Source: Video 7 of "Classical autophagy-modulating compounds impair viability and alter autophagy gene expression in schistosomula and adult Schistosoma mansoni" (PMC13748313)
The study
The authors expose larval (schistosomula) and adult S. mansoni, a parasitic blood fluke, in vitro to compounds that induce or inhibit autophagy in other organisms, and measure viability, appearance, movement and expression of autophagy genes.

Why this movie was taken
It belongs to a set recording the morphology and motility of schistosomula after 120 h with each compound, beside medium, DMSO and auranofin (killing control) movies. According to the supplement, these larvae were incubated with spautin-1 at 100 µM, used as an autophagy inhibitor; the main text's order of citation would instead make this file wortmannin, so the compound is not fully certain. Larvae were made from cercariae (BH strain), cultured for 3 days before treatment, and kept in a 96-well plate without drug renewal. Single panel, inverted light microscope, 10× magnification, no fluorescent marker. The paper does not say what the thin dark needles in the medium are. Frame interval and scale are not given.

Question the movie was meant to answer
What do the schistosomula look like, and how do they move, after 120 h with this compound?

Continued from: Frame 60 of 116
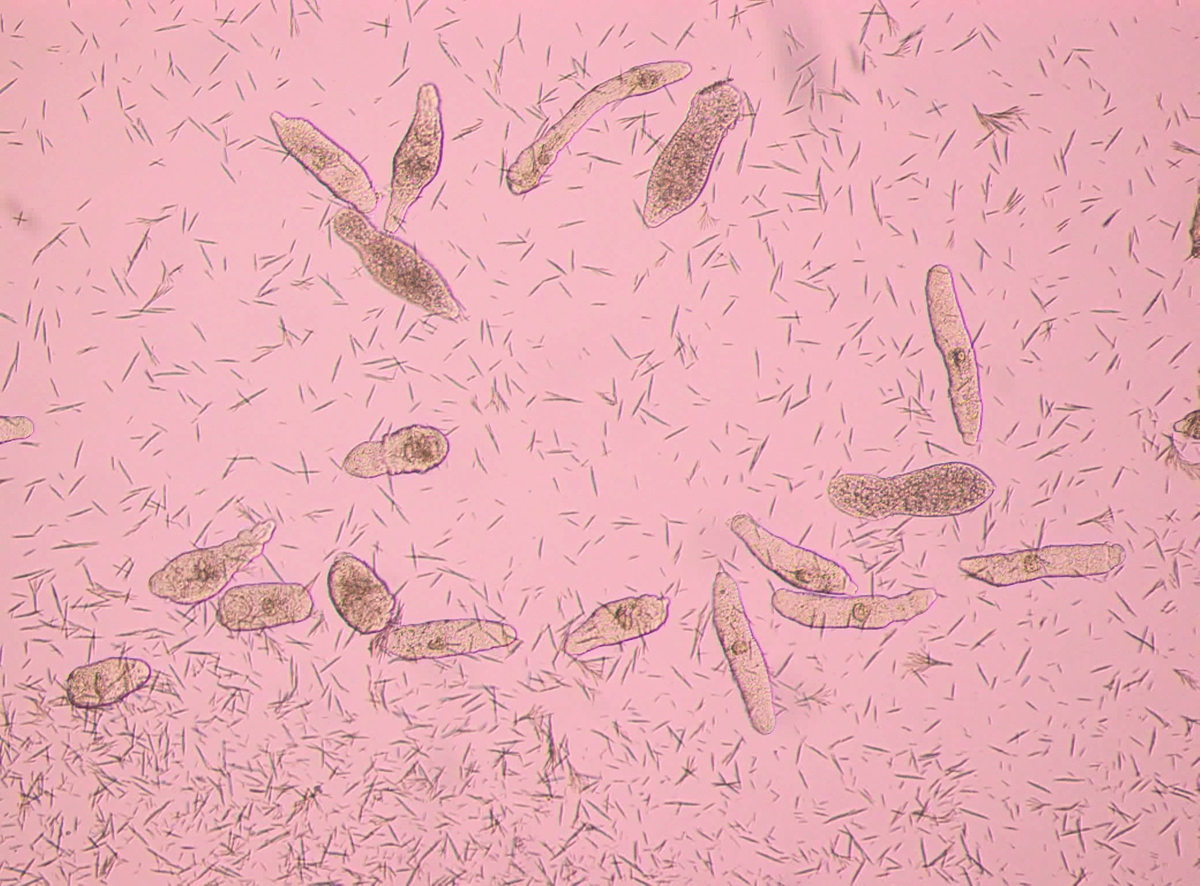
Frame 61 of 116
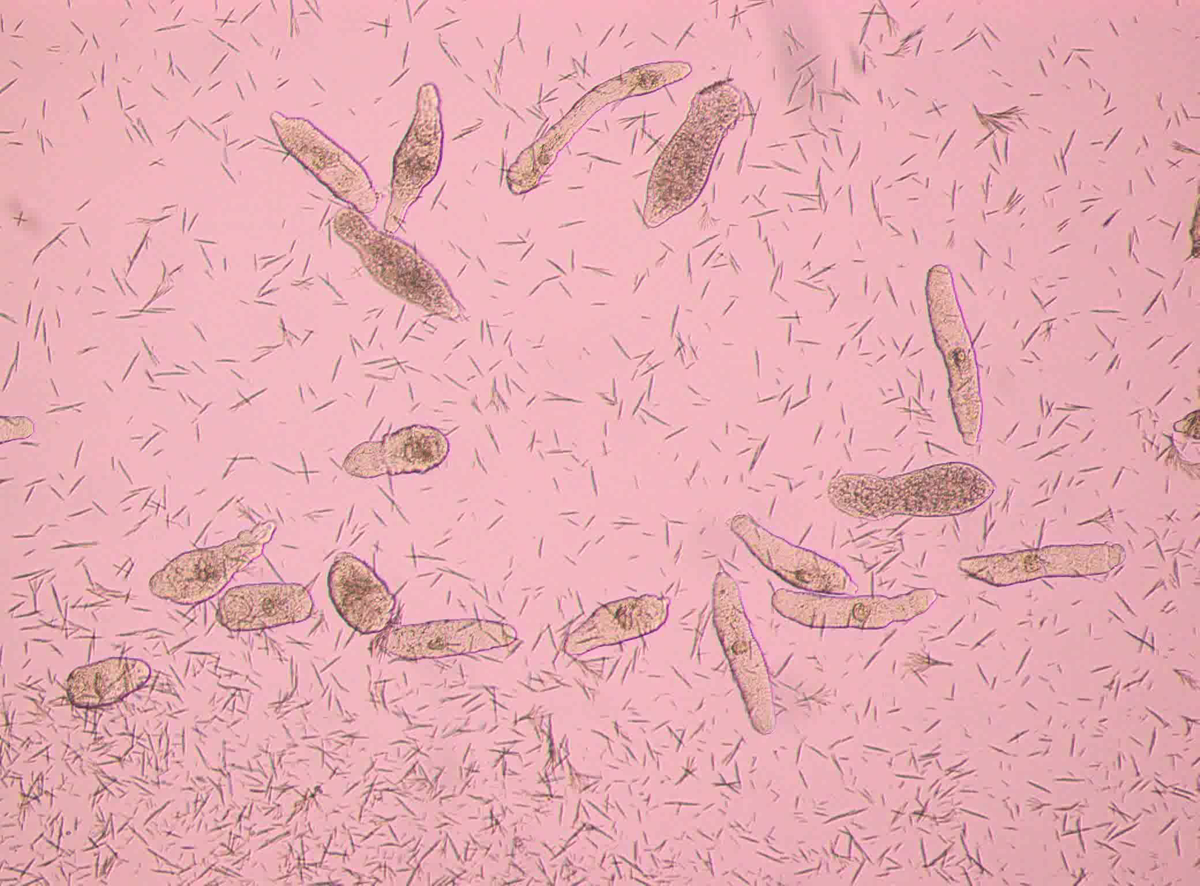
The larvae hold their contraction states across this single-frame step, with no shape change that I can separate from image flicker. This agrees with slow muscle activity but says nothing new about which animals are viable. The lower of the two touching larvae keeps the narrowing set back from its tip, so circular fibres there are probably holding steady tension. The nearly horizontal larva also keeps the cap at its end, but it has not changed since the first frame, so in that animal the boundary may be fixed anatomy, or the larva may not be moving at all.

The dark larva above them is also still. Its coarse granules fill the body and hide the discrete central patch visible in its translucent neighbours, yet its outline stays continuous. That would fit internal tissue breaking down or becoming vacuolated inside a surface that has not ruptured, but bright-field contrast cannot show whether these granules are vacuoles, lipid or autophagic structures.

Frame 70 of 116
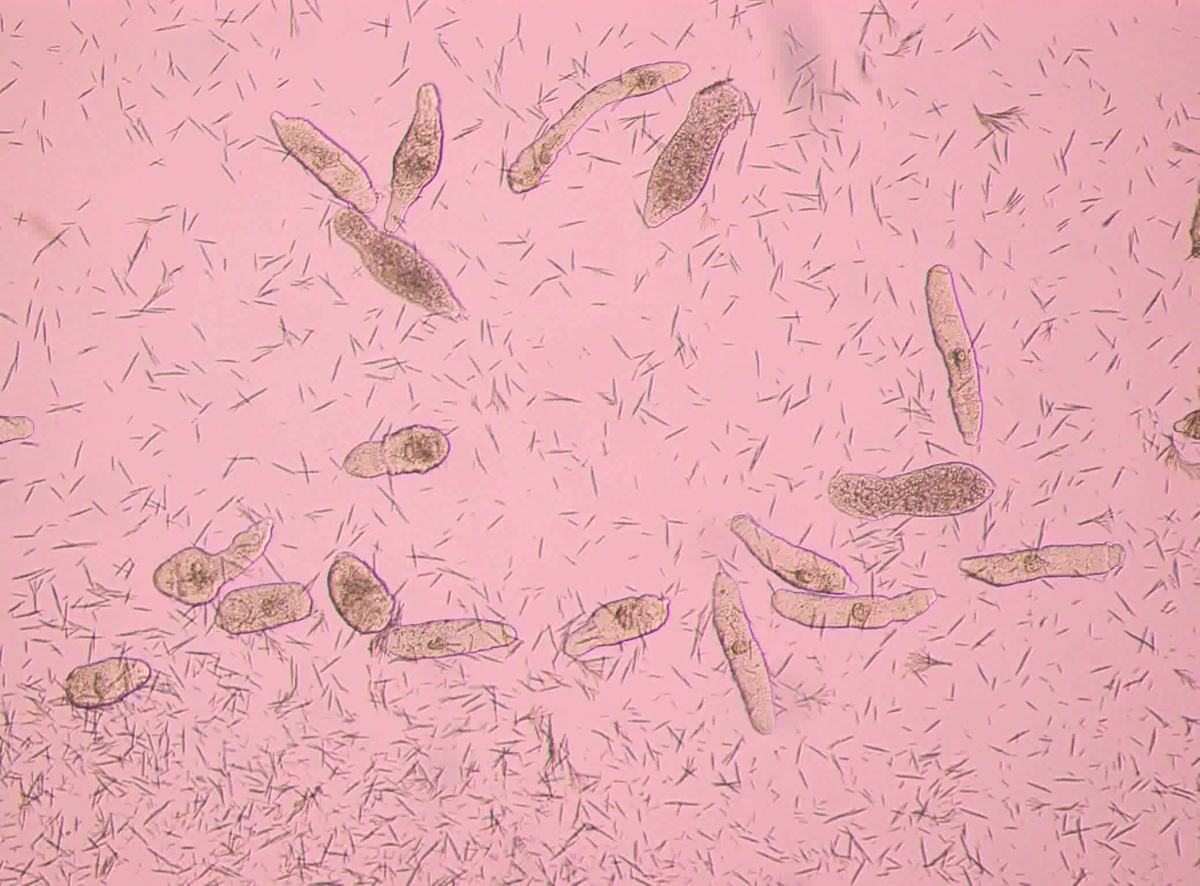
The tapered larva at lower left now makes the strongest contraction seen so far. Over these few frames, its middle narrows step by step into a waist while its broad half draws in and rounds up. Circular fibres are probably tightening at mid-body, with longitudinal fibres shortening the broad half. Because the body is fluid-rich and nearly constant in volume, squeezing one region makes another bulge. The tip curves slightly but stays in place, so the larva reshapes itself without crawling.

The oval neighbour tilts as this happens, its near end moving away from the swelling half. It is probably being pushed, so its change of position is not by itself a sign of muscle work.

As the waist forms, the scallops flatten along the neck, although shallow ripples remain toward the tip. Ripples that change with muscle state fit tegument folds better than blebs.

This larva now resembles the pinched one, showing that a waist can be made actively. The pinched larva's own waist still does not release, so sustained tone becomes more plausible but deformity is not excluded. The large, granular larvae remain still.

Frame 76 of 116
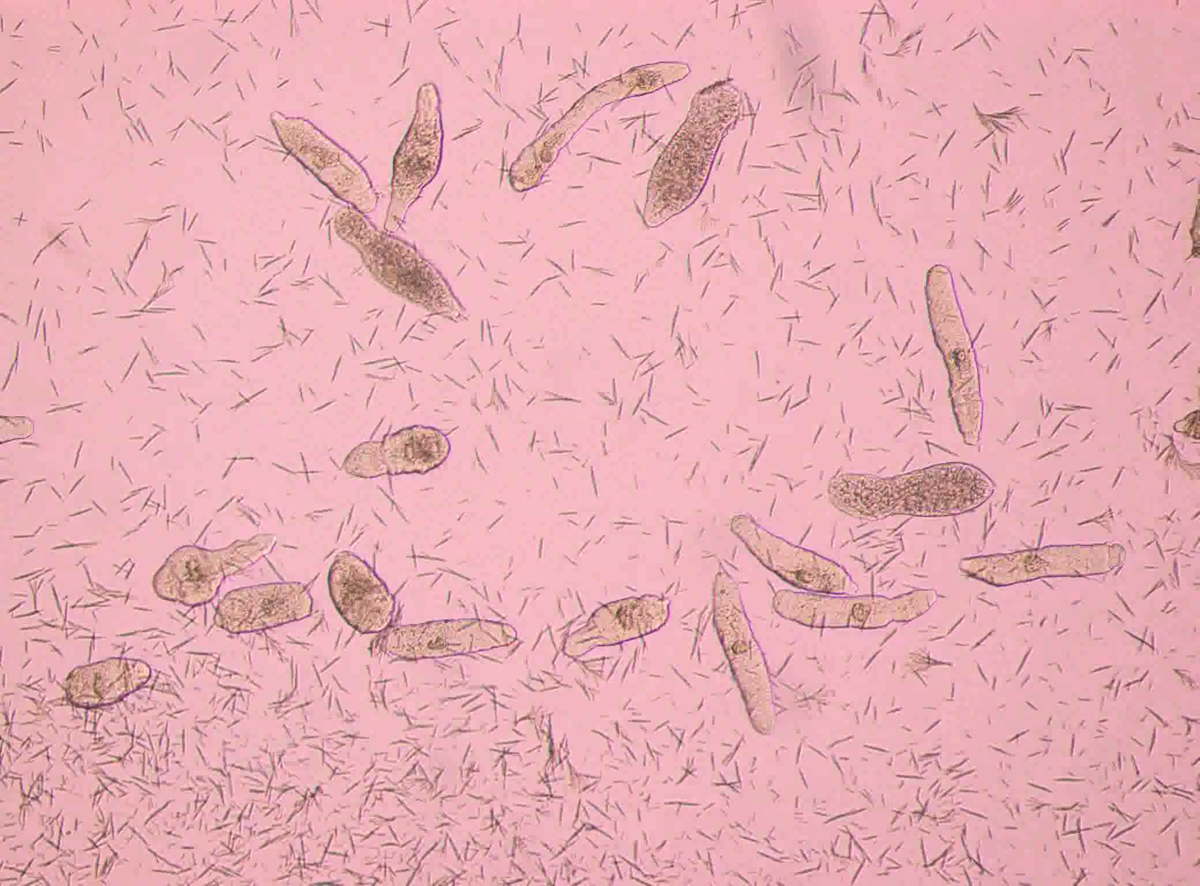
The tapered larva at lower left follows its mid-body squeeze with a steady sideways swing of the narrow half. Frame by frame, the upturned tip lowers toward the oval neighbour and the curved neck straightens, while the rounded broad half stays in place and the waist persists. Longitudinal fibres on the neighbour-facing side are probably shortening as those on the opposite side relax, with circular fibres still holding the waist. The larva can therefore hold tension in one region while bending another, which implies that some local neuromuscular control survives. The tip also becomes paler and less sharply outlined; it may have thinned as it stretched, or tilted out of focus, so I would not read this as tegument damage.

The broad half does not move after the tip, so this is bending in place rather than a crawling step. The slender larva at the top shows no clear re-extension, the pinched larva keeps its waist, and the dark, granular larvae remain still.

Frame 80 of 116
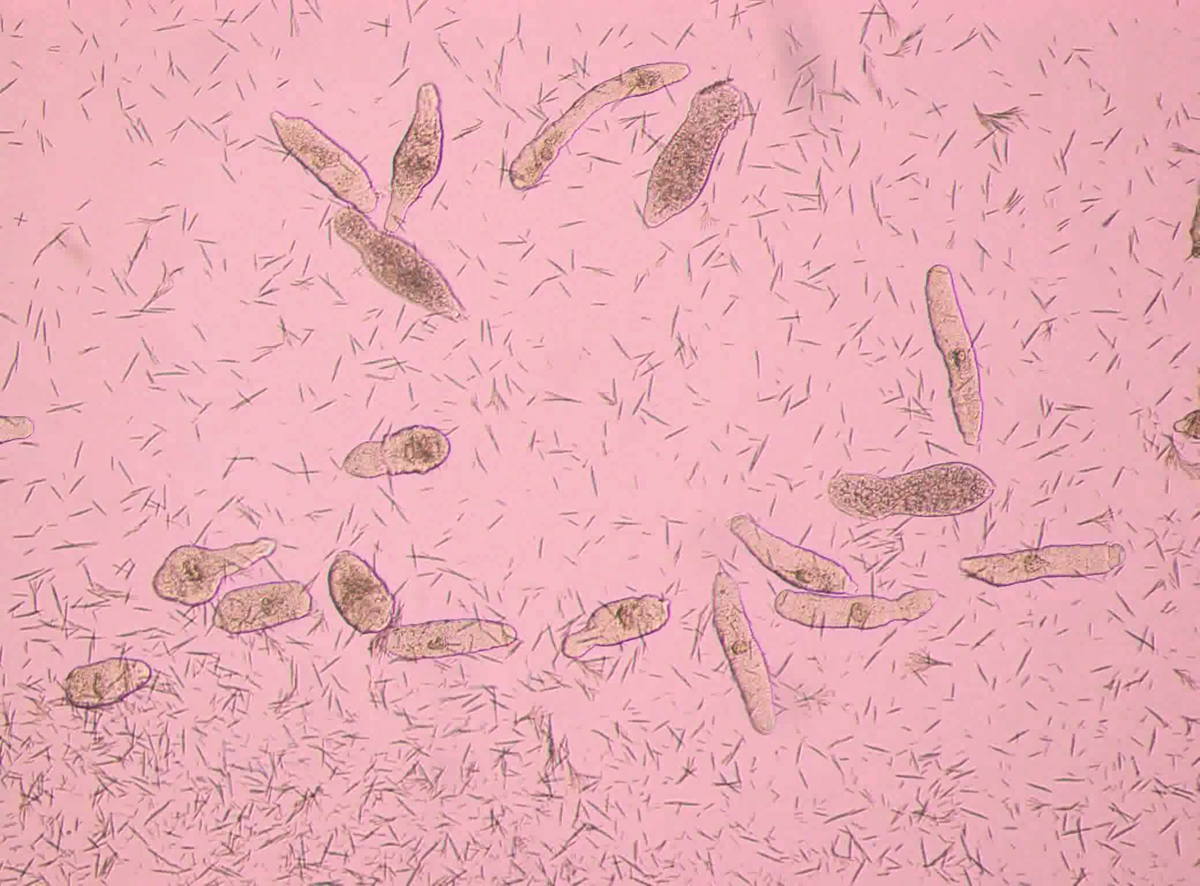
The tapered larva at lower left now squeezes just behind its narrow tip, leaving a small rounded knob, while the mid-body notch softens into a more gradual taper. Circular fibres are probably tightening near the tip as tension at the old waist eases, though the frames do not show whether one squeeze travelled along the body or two separate regions changed. The tip's outline is now continuous, so its earlier pallor was most likely a video-compression effect rather than damage.

The lower of the two touching larvae at right draws in its opposite end slightly while keeping the long-standing narrowing behind its free end, so circular tension there is sustained rather than newly made.

The dark oval larva's upper end now almost fills the pale cap it had drawn away from, so this animal does push a retracted end back out, only very slowly. That needs relaxing longitudinal fibres or renewed circular squeeze, and it shows that not every contraction here is one-way. A translucent larva further right narrows its lower half into a neck.

No larva crawls, the pinched larva keeps its waist, and the large, granular larvae remain still.

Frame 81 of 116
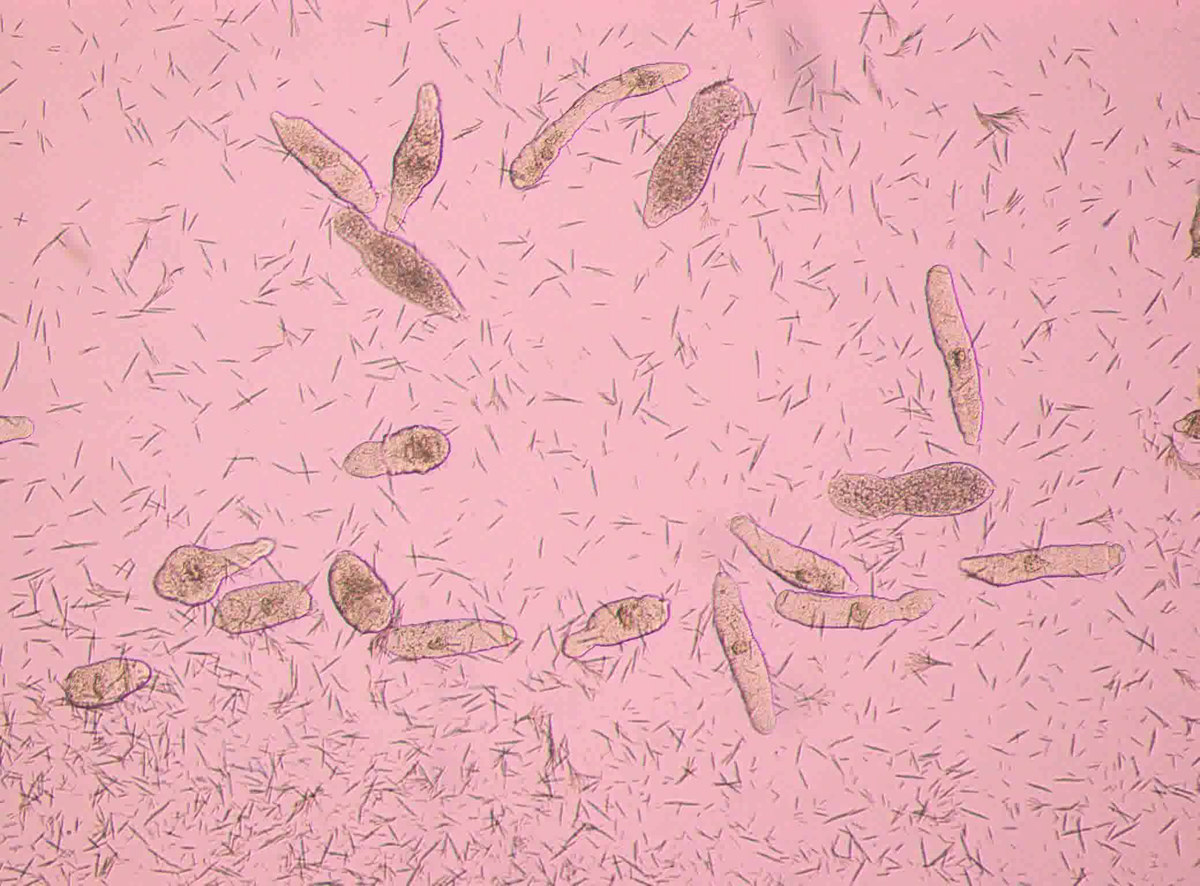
The larvae hold the contraction states they reached a frame ago, and none changes by more than image flicker. The tapered larva at lower left keeps the small knob at its narrow tip, and the lower of the two touching larvae at right keeps the narrowing behind its free end. Circular fibres in both are therefore probably holding tension rather than twitching and releasing at once, though a single frame is too short to show how long they can sustain it.

The slender, upright larva at right and the dark, granular larva below it are equally still, as both have been since the first frame, but their tissues look different. The slender one remains translucent around a discrete dark central structure, whereas coarse granules fill the other almost to its continuous outline. That contrast suggests internal damage in the granular animal, but the shared stillness means that clear tissue does not guarantee movement, and it cannot separate a resting larva from a paralysed or dead one.

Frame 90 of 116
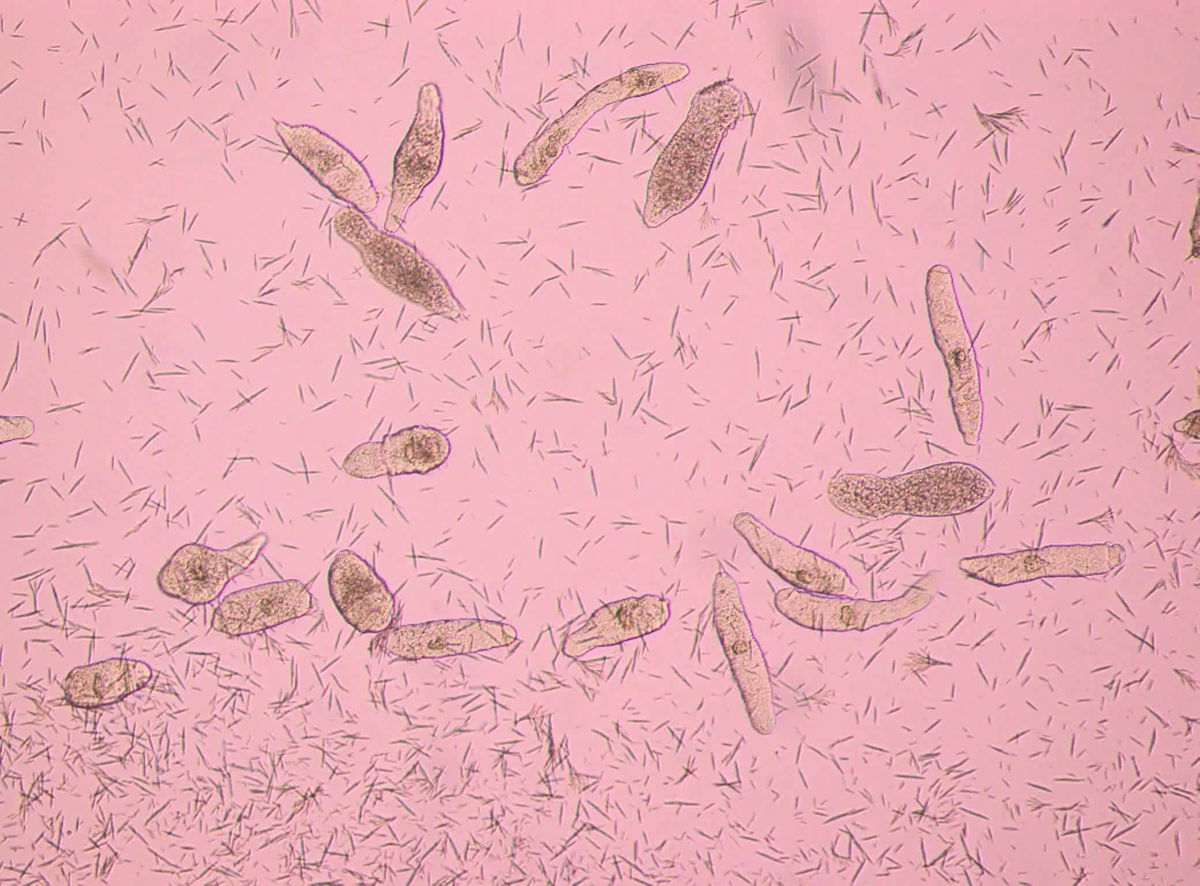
More larvae show muscle activity over this interval, and the strongest response is now a whole-body bend. The lower of the two touching larvae at right curves gradually into an arc, its free end sweeping upward. Longitudinal fibres on the inside of the curve are probably shortening as the opposite side yields. The tip's outline is too faint in these frames to judge whether it also narrows. Its other end stays in place, so it bends without crawling, and its upper neighbour starts to pivot slightly, probably nudged by the arching body.

The tapered larva at lower left reverses its earlier swing: its narrow half lifts away from the oval neighbour, and the knob is no longer distinct. Bending both ways suggests that muscle on opposite sides still works. The translucent larva at upper left draws in its free tip, adding another live animal, and the slender larva at the top retracts its lower end slightly.

The pinched larva keeps its waist, and the large, granular larvae remain still while animals beside them move, which modestly strengthens the case for paralysis or death. Several translucent larvae are equally still, so stillness is not confined to the granular ones.

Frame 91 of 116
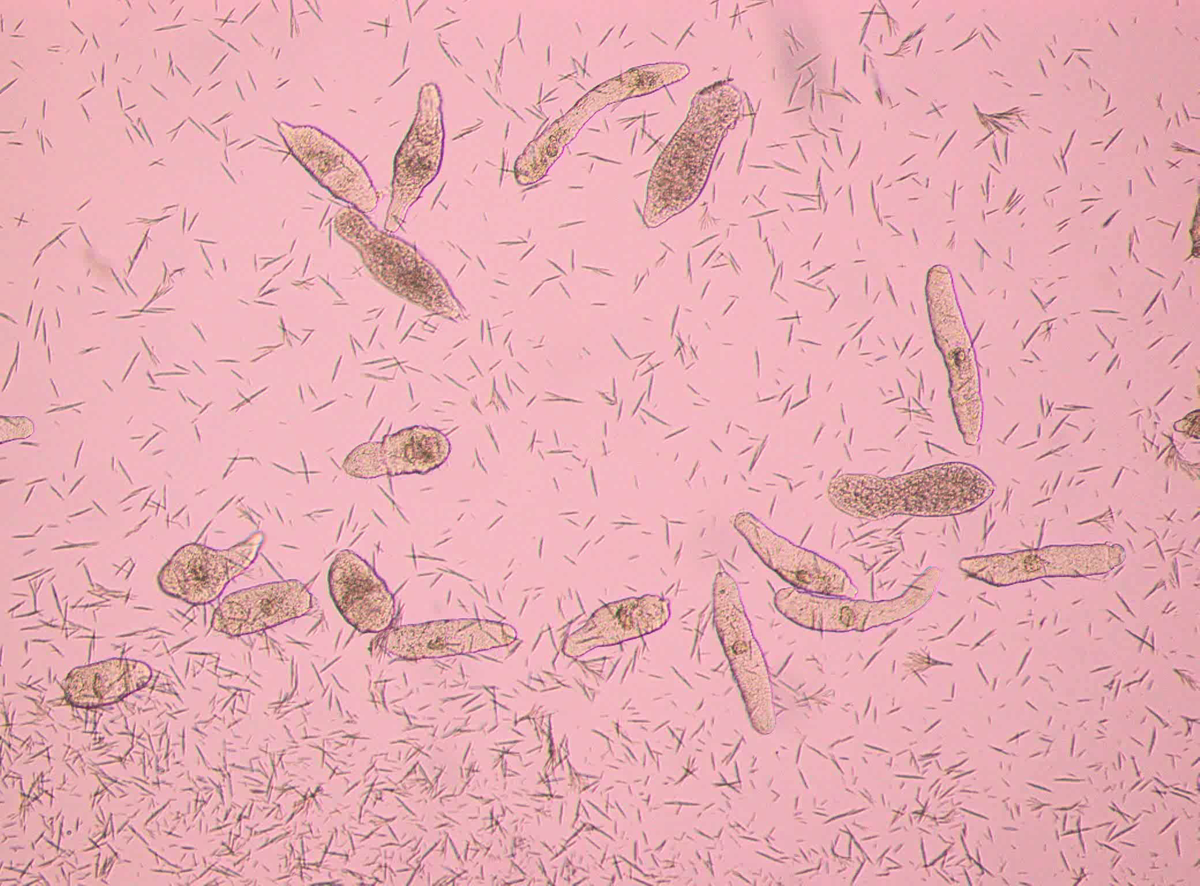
The arched larva, the lower of the two touching at right, holds its bend over this single frame, so longitudinal fibres on the inside of the curve are probably still under tension. Its free end now shows a continuous, blunt outline of fair width and curves up slightly more steeply, while its other end stays beside its neighbour; the abrupt sharpening is best explained by video compression. The collar and knob are not distinct here, which suggests that circular tension behind the tip has eased as the bend took over.

The tapered larva at lower left keeps its narrow half raised, with the tip now clear, blunt and bright-rimmed, probably because it is lifted slightly out of the focal plane. The nearly horizontal larva at right is unchanged, as it has been throughout. The large, granular larvae do not change, but one frame adds nothing about their viability.

